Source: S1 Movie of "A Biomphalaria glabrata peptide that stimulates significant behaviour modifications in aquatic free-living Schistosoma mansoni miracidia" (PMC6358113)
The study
The authors collect material released by B. glabrata, the snail host of this blood fluke, and film free-swimming miracidia before and after adding raw mucus, filtered snail water, chromatography fractions or synthetic peptides.

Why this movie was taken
It is the raw mucus test, used as the positive control. Mucus was taken from the wall and bottom of a beaker that had held B. glabrata (strain BB02) and used without processing. About 30 miracidia (Puerto Rican strain, about 2 h after hatching) swim in spring water in a Petri dish; the protocol adds 2 µl of test solution at the centre. Inverted light microscope, no fluorescent marker, single panel labelled "Raw mucus". The paper says a pipette tip shadow can appear at the application site. Field of view given as 2.500 × 1.875 mm; recorded at 25 frames per second, played at 4x; no clock or scale bar. The first and last frames show different scenes, so there may be a cut or a shift of field; the time between them is not stated.

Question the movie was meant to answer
Does the miracidia's movement change after raw snail mucus is added, and if so, how and where?

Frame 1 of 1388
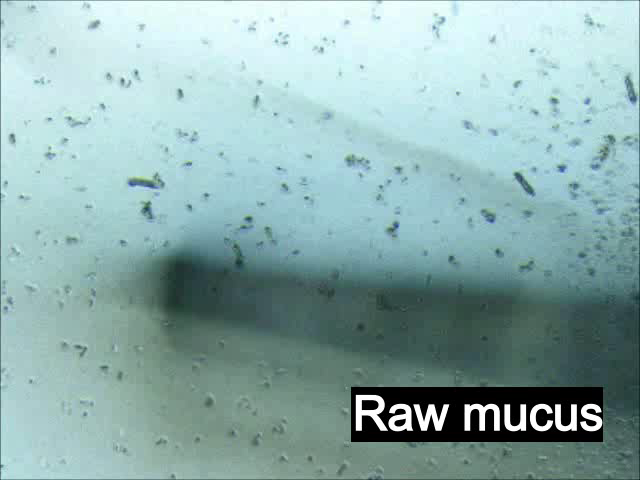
Miracidia are the free-swimming larvae of *Schistosoma mansoni*. Each is driven by beating cilia on its epidermal plates, steered by a small nervous system and neuromuscular body wall, and fuelled by stored glycogen. Because they do not feed, they have only hours to find and penetrate a *Biomphalaria* snail. In other work, miracidia away from a host swim fast and fairly straight, whereas snail-derived chemicals make them turn more often and change speed, which keeps them near the source. Raw mucus probably carries a mixture of such cues, spreading from the drop by diffusion and flow, so the test is whether larvae change their paths and gather where it is added.

At this moment the dish is at or near application: the broad blurred shadow of the pipette tip reaches into the field, though the frame cannot show whether mucus has left it. Three slender, dark bodies, two on the far side of the tip's shaft and one near its open end, are roughly 110–140 µm long at the stated field size, so they are probably miracidia in extended swimming posture. The many smaller grains are probably debris. The candidate larvae are scattered and point in different directions, with no cluster at the tip; their speed and turning cannot be judged from one frame.

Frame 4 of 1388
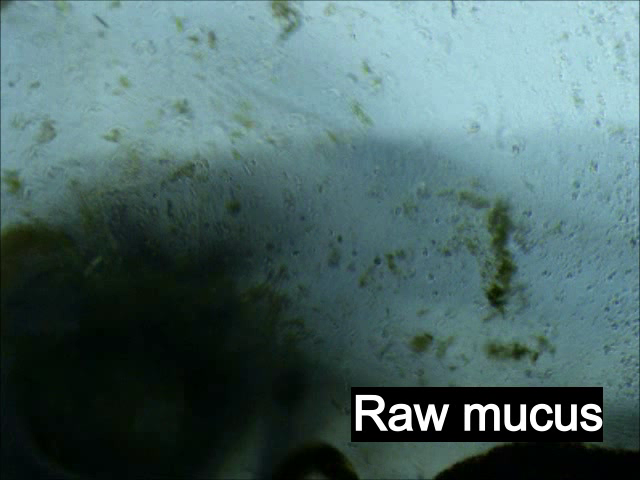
No larval response can be read here, because the scene is replaced within three frames, too abruptly for swimming or for diffusion of mucus. At 4x playback this would be about half a second of real time, and the scattered grains do not carry over, so a cut or a large shift of field is likely. The three candidate miracidia from the first frame cannot be followed, and that frame is not a safe baseline.

The water now holds ragged clumps, one about 0.4 mm long, and a large, blurred, opaque mass. The clumps are probably raw mucus binding algae, faeces or sediment from the snail beaker; the opaque mass could be similar material or an out-of-focus tip. If mucus is present, such clumps would probably release cues from several places, not one neat central source. One slender body, about 0.1 mm long and lying over the mass, may be a miracidium, but no cluster of larvae is recognisable.

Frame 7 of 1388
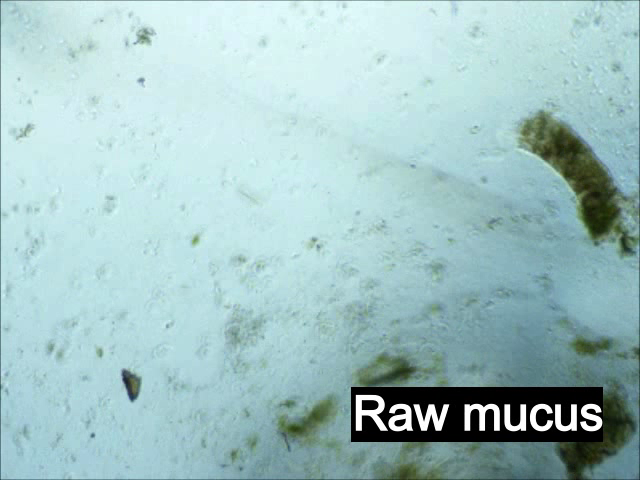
Snail material is probably being driven through the water by the pipetting flow, so cues would reach the larvae first by bulk flow, well ahead of diffusion. In about half a second of real time the opaque mass has gone and a different set of particles fills the field, including a curved, even-width brown rod about 0.55 mm long. Its shape suggests a snail faecal pellet, which fits mucus scraped unprocessed from the beaker. Faint folds and aligned grains across the water could be mucus sheets being drawn out, and the smeared clumps may still be moving.

This second rapid replacement weakens my earlier preference for a cut: injection flow of several millimetres per second could explain both changes, although a shifted dish remains possible.

One or two slender bodies about 0.1 mm long might be miracidia, but none can be matched to earlier candidates. Any displacement now could be passive, so no turning or gathering response can be claimed.

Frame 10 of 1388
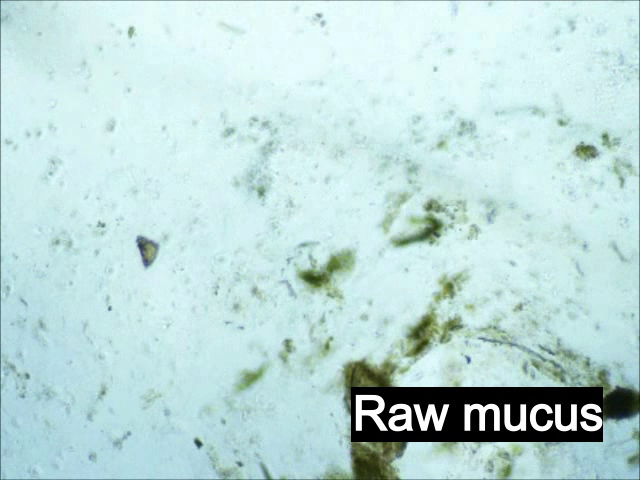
Bulk flow is carrying the snail material and spreading it unevenly through the water. A recognisable angular grain and several ragged clumps from the previous frame have all travelled the same way, away from the side where new material is entering. The grain moved about 0.5 mm in roughly half a second of real time, about 1 mm/s, and others apparently went farther. Unequal displacements fit sheared fluid better than a rigid shift of the dish, supporting flow over a cut for this interval.

More material arrives behind them, including a blocky brown mass and long filaments lying along a curved band of debris. The filaments could be mucus strands or algae stretched by the flow. Such sheets and strands would give larvae patchy, moving cues.

A slender body beside one clump has travelled with it, so it is carried or attached, whether miracidium or debris. Drift this fast could mask larval swimming, about 2 mm/s in other work, and no larval response is visible.

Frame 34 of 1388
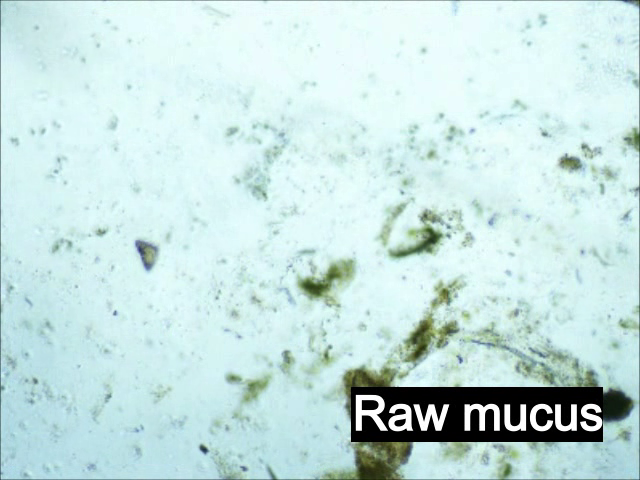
A miracidium has already reached the mucus and stopped on it, within about 5 s of real time from the movie's start. The pipetting flow has largely died away: over about 4 s the angular grain and central clumps barely move, and a clump near the far edge creeps about 0.08 mm, roughly 0.02 mm/s against 1 mm/s before. Viscous drag in shallow water probably stopped the flow, and mucus strands may tether the clumps. Cues released from them would now spread mainly by diffusion, slowly enough to leave steep local gradients.

The larva, slender and about 85 µm long, appears at about 3.4 s beside the small clump near the blocky mass, while the particles around it stay put, so its cilia must be moving it. It passes along the clump over the next 1–1.5 s and is still at its outer tip now, shortened to about 55 µm, either by its body-wall muscle or by tilting end-on. That fits contact with a host-derived surface, though brief snagging would look alike.

The slender body I noted travelling with a clump has stayed there, thin and bent, so it is more likely debris. One visitor is not yet gathering.

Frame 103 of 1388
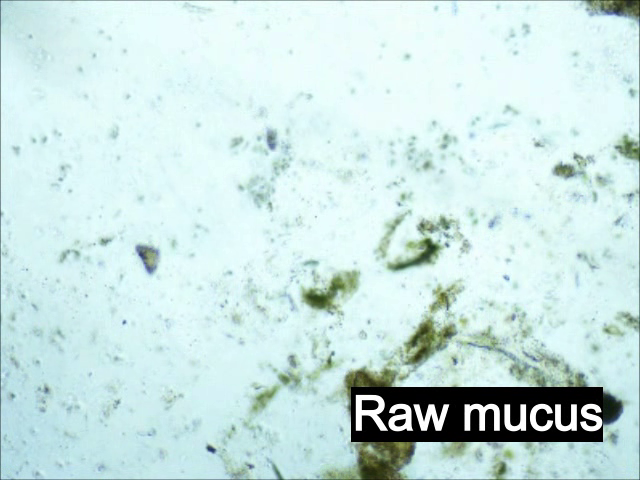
Miracidia now return to snail material or stop on it, not only cross it. The larva at the small clump swims off at about 6 s of real time, is back within 1.5 s, rests beside the clump as a compact body, then works along it. Coming straight back to a place just left fits a larva that turns when it loses a host cue; in other work miracidia turn most when leaving snail-conditioned water (PMC12704881).

From about 11 s slender larvae pass through the patch, while the clumps barely move, and most leave. One compact body, about 55 µm long, shows near the central clump, either contracted or seen nearly end-on. Another appears among the loose grains of the curved clump.

A further larva enters from the far edge at about 13 s, runs nearly straight at about 0.2 mm/s, and slows to about 0.1 mm/s as it reaches the loose clump, where it is now. Free miracidia swim about ten times faster in other work, so either a cue or viscous mucus is already slowing it. The halt at a visible clump argues for local arrest, but no group has formed.

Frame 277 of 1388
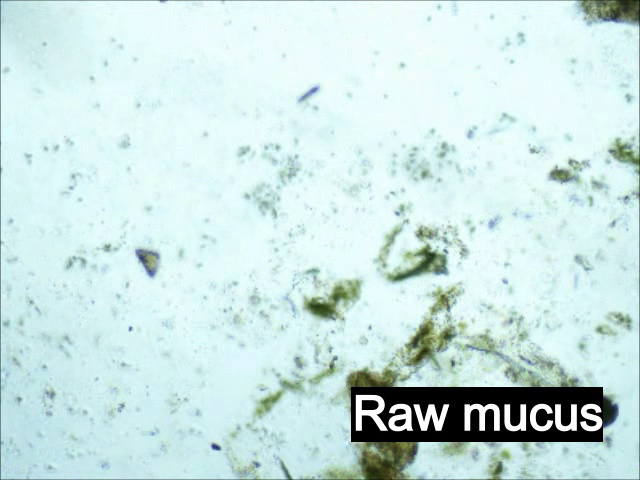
Miracidia now stop at several snail particles, search over them and move on, which fits local, reversible arrest on host-derived material. The larva that reached the loose clump stays on it for about 9 s of real time as a compact body, then departs at about 0.1 mm/s. Meanwhile up to three larvae work round the angular grain for about 7 s, bending, rounding up and circling within about 0.2 mm before they leave. A pear-shaped larva then holds in apparently open water between that grain and the central clump for about 8 s, and two compact bodies move along the rim of the curved clump, where one still is.

Bending and shortening are body-wall muscle work, and turning over a small area keeps a larva near a cue. Repeated departures weaken simple trapping in sticky mucus, though brief sticking remains possible. Small ciliates brought in with the mucus could pass for some of the compact bodies.

Slender larvae about 0.1 mm long still come and go; one winds across the far side at about 0.3 mm/s instead of running straight. Up to about four candidates are present together, spread among particles, not at one gathering point.

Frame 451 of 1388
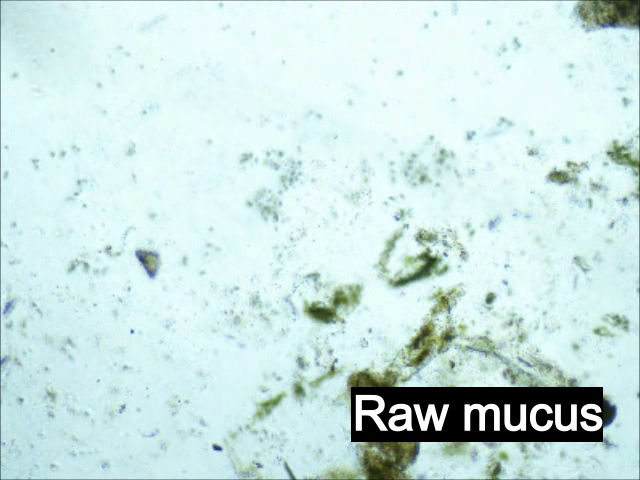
One miracidium stays and searches the patch through the whole interval, as expected if mucus cues trigger slow, local, turning movement. The compact body on the curved clump's rim detaches at about 53 s of real time as a pear-shaped larva, crosses to the brown strand within about 2 s, works on its end for about 6 s, then moves into the gap beside it. It can be followed almost step by step, so it is one animal, and it stays within about 0.4 mm. It shortens to about 45–50 µm and lengthens again almost in place, through body-wall contraction or by tipping end-on. Its free movement between stops argues against simple trapping.

A second larva reaches the large brown mass cut off at the field corner, probably the faecal pellet carried there by the early flow. It rounds up at the edge, works over or under that end for about 5 s, swims off and appears to curve back within 3 s. Faecal material can therefore hold a visitor briefly.

Slender swimmers still pass, and two probable ones lie at the field margin, so there is searching and lingering but no cluster.

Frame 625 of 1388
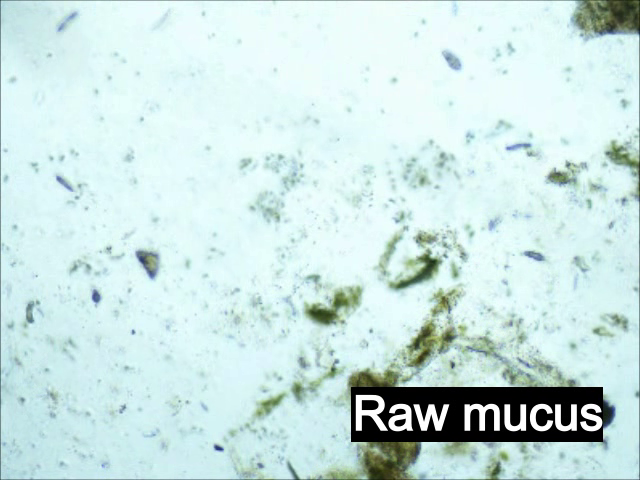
Several miracidia now switch from crossing the patch to staying put, the clearest sign so far of arrest after mucus was added. The larva followed since the curved clump moves out beyond it, shifts about 0.2 mm, then stays within roughly 50 µm. Another settles on the far-edge side and holds its place for over 15 s of real time, and a third, compact, stays below the angular grain for nearly 20 s. One resident changes from rounded to slender, about 0.1 mm long, without leaving, as expected if body-wall muscles extend and shorten it while its front end probes or sticks. All three sit in apparently clear water, so transparent mucus or dissolved cue may hold them.

A burst of slender swimmers crosses at about 73–83 s. One probably comes in at about 0.6 mm/s, slows near the central clump, doubles back and leaves, a turn within the patch of the kind that keeps larvae near a source.

Late on, a broad, granular body about 110 µm long glides in from the far edge at well under 0.1 mm/s; it may be a slowed, flattened miracidium or a ciliate. About seven or eight candidates are present, the most so far, spread across the patch.

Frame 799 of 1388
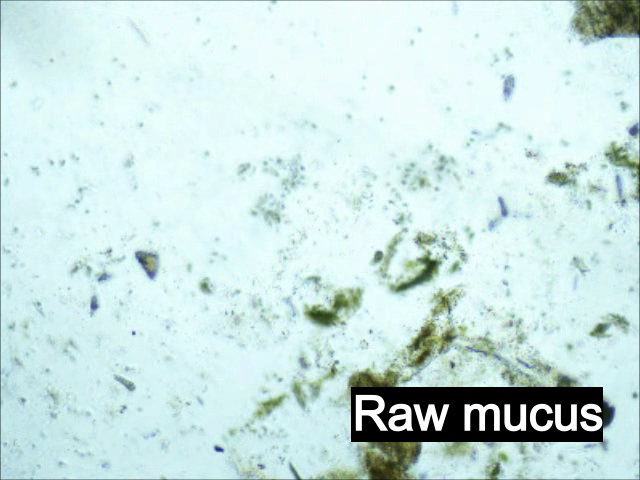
Arrest on the mucus patch is spreading among the miracidia, yet it looks reversible, as a host search should be. Over about 28 s of real time, the broad body in open water glides about 0.3 mm toward a slender resident, turns back about 0.15 mm after nearly touching it, then settles and shifts only tens of micrometres. A pear-shaped larva holds at the far-edge clumps for about 25 s. Below the angular grain the compact larva stays throughout and a second joins about 0.1 mm away. At the end, a slender larva swims up to the curved clump's arm and shortens against it.

Two earlier residents leave. One shortens from slender to rounded with a narrow end and then goes, after roughly 45 s there. The other extends, probably loops round within about 2 s, and settles about 0.25 mm away. Their release argues against permanent entanglement, and the loop back fits a larva that turns when it leaves a cue.

Another body creeps about 0.5 mm through the near-edge debris at about 20 µm/s, far below free swimming. It stays near larval length, so it is probably a slowed larva crawling or pushing through mucus. About nine candidates are present, with more long stays but no single cluster.

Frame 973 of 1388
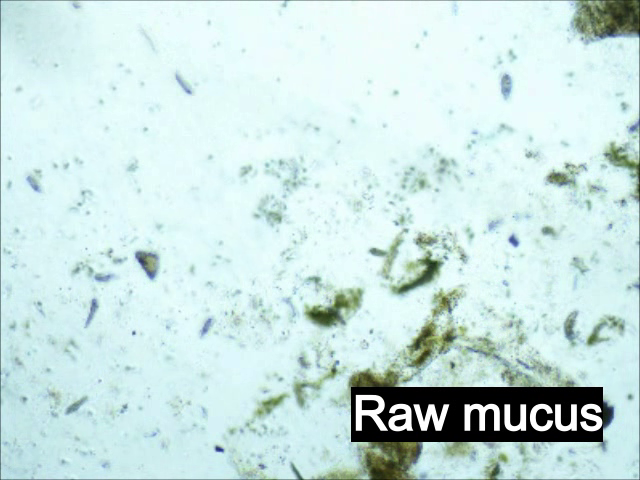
Miracidia continue to accumulate by staying, as expected if mucus cues or stickiness hold them. The larva that reached the curved clump works along its arm for about 5 s of real time, then fixes one end against it and projects from it for the remaining 23 s or so, as a larva attaching by its front end would; which end touches cannot be told. The broad body and the larva by the far-edge clumps keep their places, both larvae below the angular grain remain and lengthen, and a newcomer between that grain and the central clump holds within about 50 µm.

One slender larva shows a slow approach directly. It enters from the far edge, winds toward the angular grain at about 0.1 mm/s for 13 s, slows to about 0.03 mm/s beside it for about 4 s, then leaves faster. Slowing near material and speeding away fits a cue-driven change, though thicker mucus there would do the same.

Not every body is a miracidium. Near the far-edge debris an animal goes from about 220 µm to under 90 µm, then back to about 140 µm; that telescoping suits a bdelloid rotifer brought in with the mucus. About a dozen candidates are present, the most so far, still scattered.

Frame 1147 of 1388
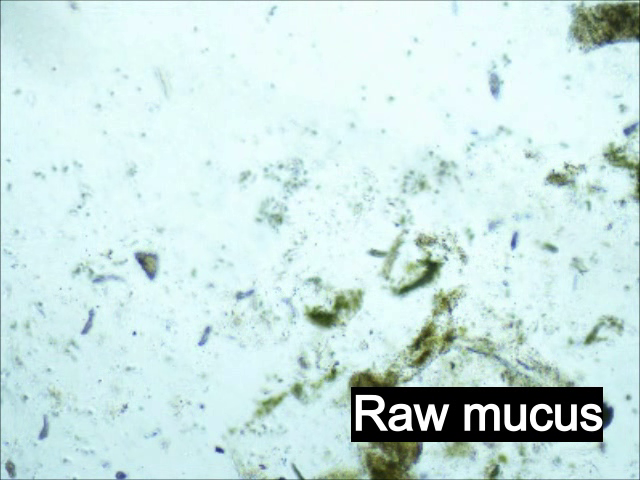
Miracidia on the patch are now mostly held in place, with more body movement than travel, as expected of arrested larvae probing the mucus, though partial sticking would look similar. Over about 28 s of real time, both larvae below the angular grain, the one between it and the central clump, and the one fixed end-on to the curved clump's arm all stay, shifting only tens of micrometres. The larva by the far-edge clumps changes from rounded to slender, and the rounded resident beyond the curved clump lengthens almost in place to about 75 µm, either as the body wall relaxes or as it tips flat.

A newcomer circles the central clump for a few seconds, then settles beside it and stays over 20 s. Another resident toward the near edge appears to be the slow creeper, now halted. The broad body holds for about 23 s, then shifts roughly 45 µm as another larva passes close, so it is not rigidly fixed. Other slender larvae pass through and go.

The telescoping animal by the far-edge debris balls up to about 65 µm, then stretches beyond 200 µm, strengthening the rotifer reading, before it withdraws from view.

About a dozen candidates remain, with no clear further rise: retention has perhaps levelled off, still without a single cluster.

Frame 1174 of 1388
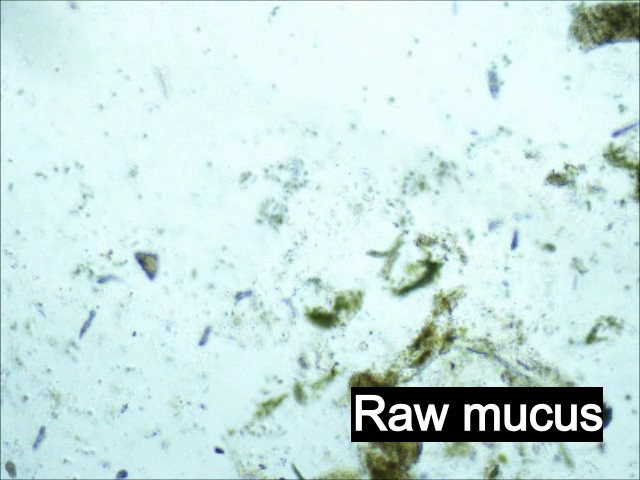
The retained miracidia stay put while their bodies keep working, as expected of larvae that have stopped travelling but are still probing the mucus. This interval is only about 4 s of real time, too short to show a change in accumulation, but it shows posture changing without displacement. The lower larva beneath the angular grain stretches from roughly 100 to 120 µm almost in place, while its neighbour appears somewhat shorter. The larva by the far-edge clumps draws out from a club shape to a slender one, with one end still in the same place. The resident toward the near edge goes from swollen at one end to slender within about 1.5 s, then slips about 45 µm along its long axis. Body-wall muscle probably drives these shape changes, and the slip argues against rigid entanglement, though a sticky hold remains possible.

A broader body enters beyond the grain, rounds or turns end-on, and is gone within about 1.5 s; it may be a passing miracidium, since larvae here change look with depth, or a ciliate.

The probable rotifer is out of sight, and the residents remain scattered, with no convergence.

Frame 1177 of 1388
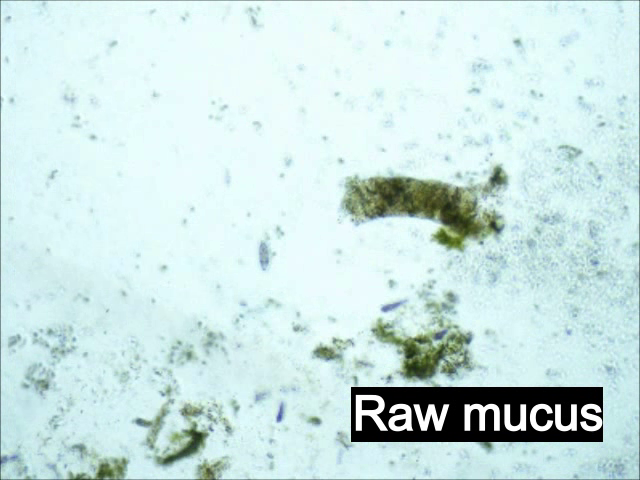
The retained miracidia keep their places relative to the mucus while the whole scene moves about 1.1 mm in half a second of real time. Clumps and larvae share the same displacement, so the dish or field was probably shifted; the sheared flow seen early on moved particles unequally. The resident beyond the curved clump, the broad body in open water and the slender larva by the far-edge clumps keep their spacing to nearby particles within a few tens of micrometres, consistent with continued arrest or a sticky hold.

The new view shows a second probable larva, about 60 µm long, among the far-edge clumps, so at least two are close together there. The brown mass cut off at the corner is one end of a curved rod about 0.6 mm long, perhaps the faecal pellet seen earlier, bordered by fine granular material. This could be mucus-bound debris or bacteria, but no larvae clearly gather on either. The residents below the angular grain are now out of view, so counts cannot be compared.

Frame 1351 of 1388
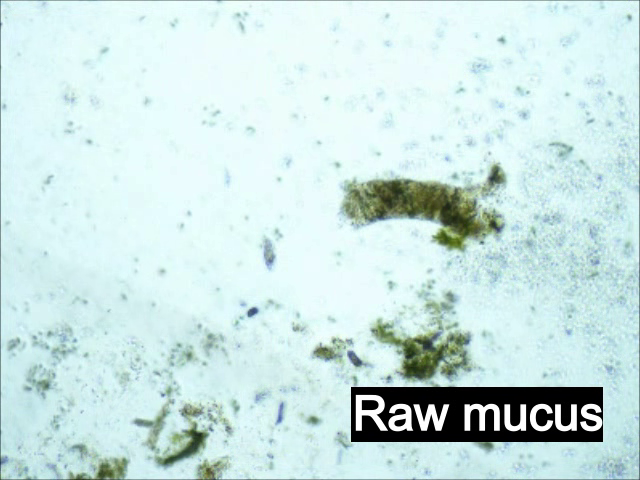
Miracidia still alternate between leaving and lingering, as expected if mucus cues or a sticky hold arrest them reversibly. The slender larva by the far-edge clumps, resident for about 90 s of real time, stretches to a thin thread and swims off about 6 s into the interval, so even a long stay was not permanent trapping. It curves round within about 1 s, probably as the same animal that then shortens beside the small neighbouring clump, roughly 0.25 mm away. That larva stays there for over 20 s, turning, pivoting and changing from pear-shaped to rounded to elongate, as body-wall muscle would drive during probing.

A further slender larva swims up to the large far-edge clump and is lost among its particles. A dark body later lies about 50 µm inside, while the earlier resident still shows at its edge, so two larvae are probably on this clump.

The larva end-on to the curved clump's arm, the resident beyond it and the broad body keep their places; the broad one's paler, granular look leaves a ciliate possible. Late in the interval a swimmer comes in past the broad body, stops in open water and rounds up to about 45 µm.

No larva settles on the probable faecal pellet here, so retention remains patchy.

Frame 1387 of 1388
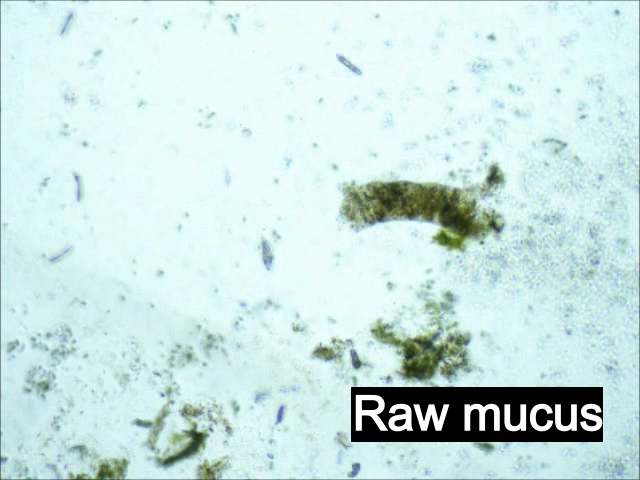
Retained and free-swimming miracidia share the patch as the movie ends, which fits a local, reversible hold rather than arrest of every larva. Over nearly 6 s of real time, the broad body, the larva end-on to the curved clump's arm and the larva by the small clump stay put. The compact newcomer holds for about 3 s, rounds up, then lengthens and moves away as a slender, curved larva.

In the last 2 s or so, several larvae about 95–120 µm long come through the open water, and four or five are present at the end. One can be followed: it runs straight at about 1.1–1.2 mm/s to the faecal pellet, touches its edge, and probably turns back within about 0.5 s. Its speed shows that cilia still drive fast, direct swimming outside the held group, and the pellet does not keep this visitor.

Overall, larvae linger in patches without a single cluster. Individual larvae can be seen slowing, stopping, doubling back and restarting, but with no usable baseline before mucus, this movie alone cannot give the size of the change in speed or turning, or separate cue-driven arrest from stickiness.

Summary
Miracidia swim with cilia, change shape using body-wall muscle and have only hours to find a snail; in other work, snail cues make them turn and linger (PMC12704881). Times are real time from movie start. At 0 s the pipette tip is present. By 0.5 s the scene is replaced, by a cut or by flow, and around 1–1.5 s flow carries snail material at about 1 mm/s. By 5 s drift has nearly stopped, so released cues would spread mainly by diffusion.

The first larva reaches a clump at about 3.4 s and shortens on it; after leaving it comes straight back. From 16–44 s larvae slow, stop and search at several clumps for 7–9 s at a time. By 100 s several hold position, and candidates rise from about four at 44 s to eight at 100 s and a dozen at 156 and 183 s. The longest stays exceed 80 s, with bodies lengthening and shortening almost in place; one resident leaves after about 90 s. The field shifts at about 188 s. By 222 s residents and passing swimmers share the patch.

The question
Yes, with limits. After mucus arrives, movement on the patch shifts from short visits (frames 22–103) through local searching (103–451) to long, reversible arrest (451–1387). Larvae slow, double back or restart within the patch (frames 82–106, 454–481, 835–958). They accumulate at clumps and in apparently clear water, with no single cluster. A dozen in this field is striking when the dish holds about 30; a related assay used a 100 mm dish (PMC9114394).

Frame 1 is not a usable baseline. In the authors' *Oncomelania* movie, larvae crossing before addition run straight at about 2.1 mm/s, and no held group was seen in the views checked afterwards. Larvae followed here go at 0.03–1.2 mm/s, but the fastest swimmers are hard to link, so the size of the change is not measured. Cues, sticky or viscous mucus, or both could cause it, and some bodies may not be miracidia.

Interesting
First, raw mucus mostly stops larvae, whereas in the authors' filtered snail-water movie they keep swimming, about 40% slower and in tight circles. Dissolved cues may drive turning while the gel or its surface supplies the hold. One larva stays end-on to a clump arm for nearly 90 s (frames 829–1387), as if attached. I am fairly sure of the difference, less of the cause. Filtered mucus, inert gel of matched viscosity and high-speed imaging of cilia and the front end would separate them.

Second, the faecal pellet holds larvae poorly. One works over its end for about 5 s and leaves (frames 391–430); another touches it and turns back (1381–1387). Transparent mucus may carry the effective cue, or texture may matter. Confidence is low because few encounters were seen. Stained mucus and washed pellets would test this.

Third, a body telescoping between about 65 and over 200 µm (frames 808–1078) is probably a bdelloid rotifer from the beaker. In other work, a *Rotaria rotatoria* compound paralyses schistosome cercariae (PMC6797223), so companion animals might affect miracidia. The identity is likely; any effect is speculative. Rotifer-only water would test it.

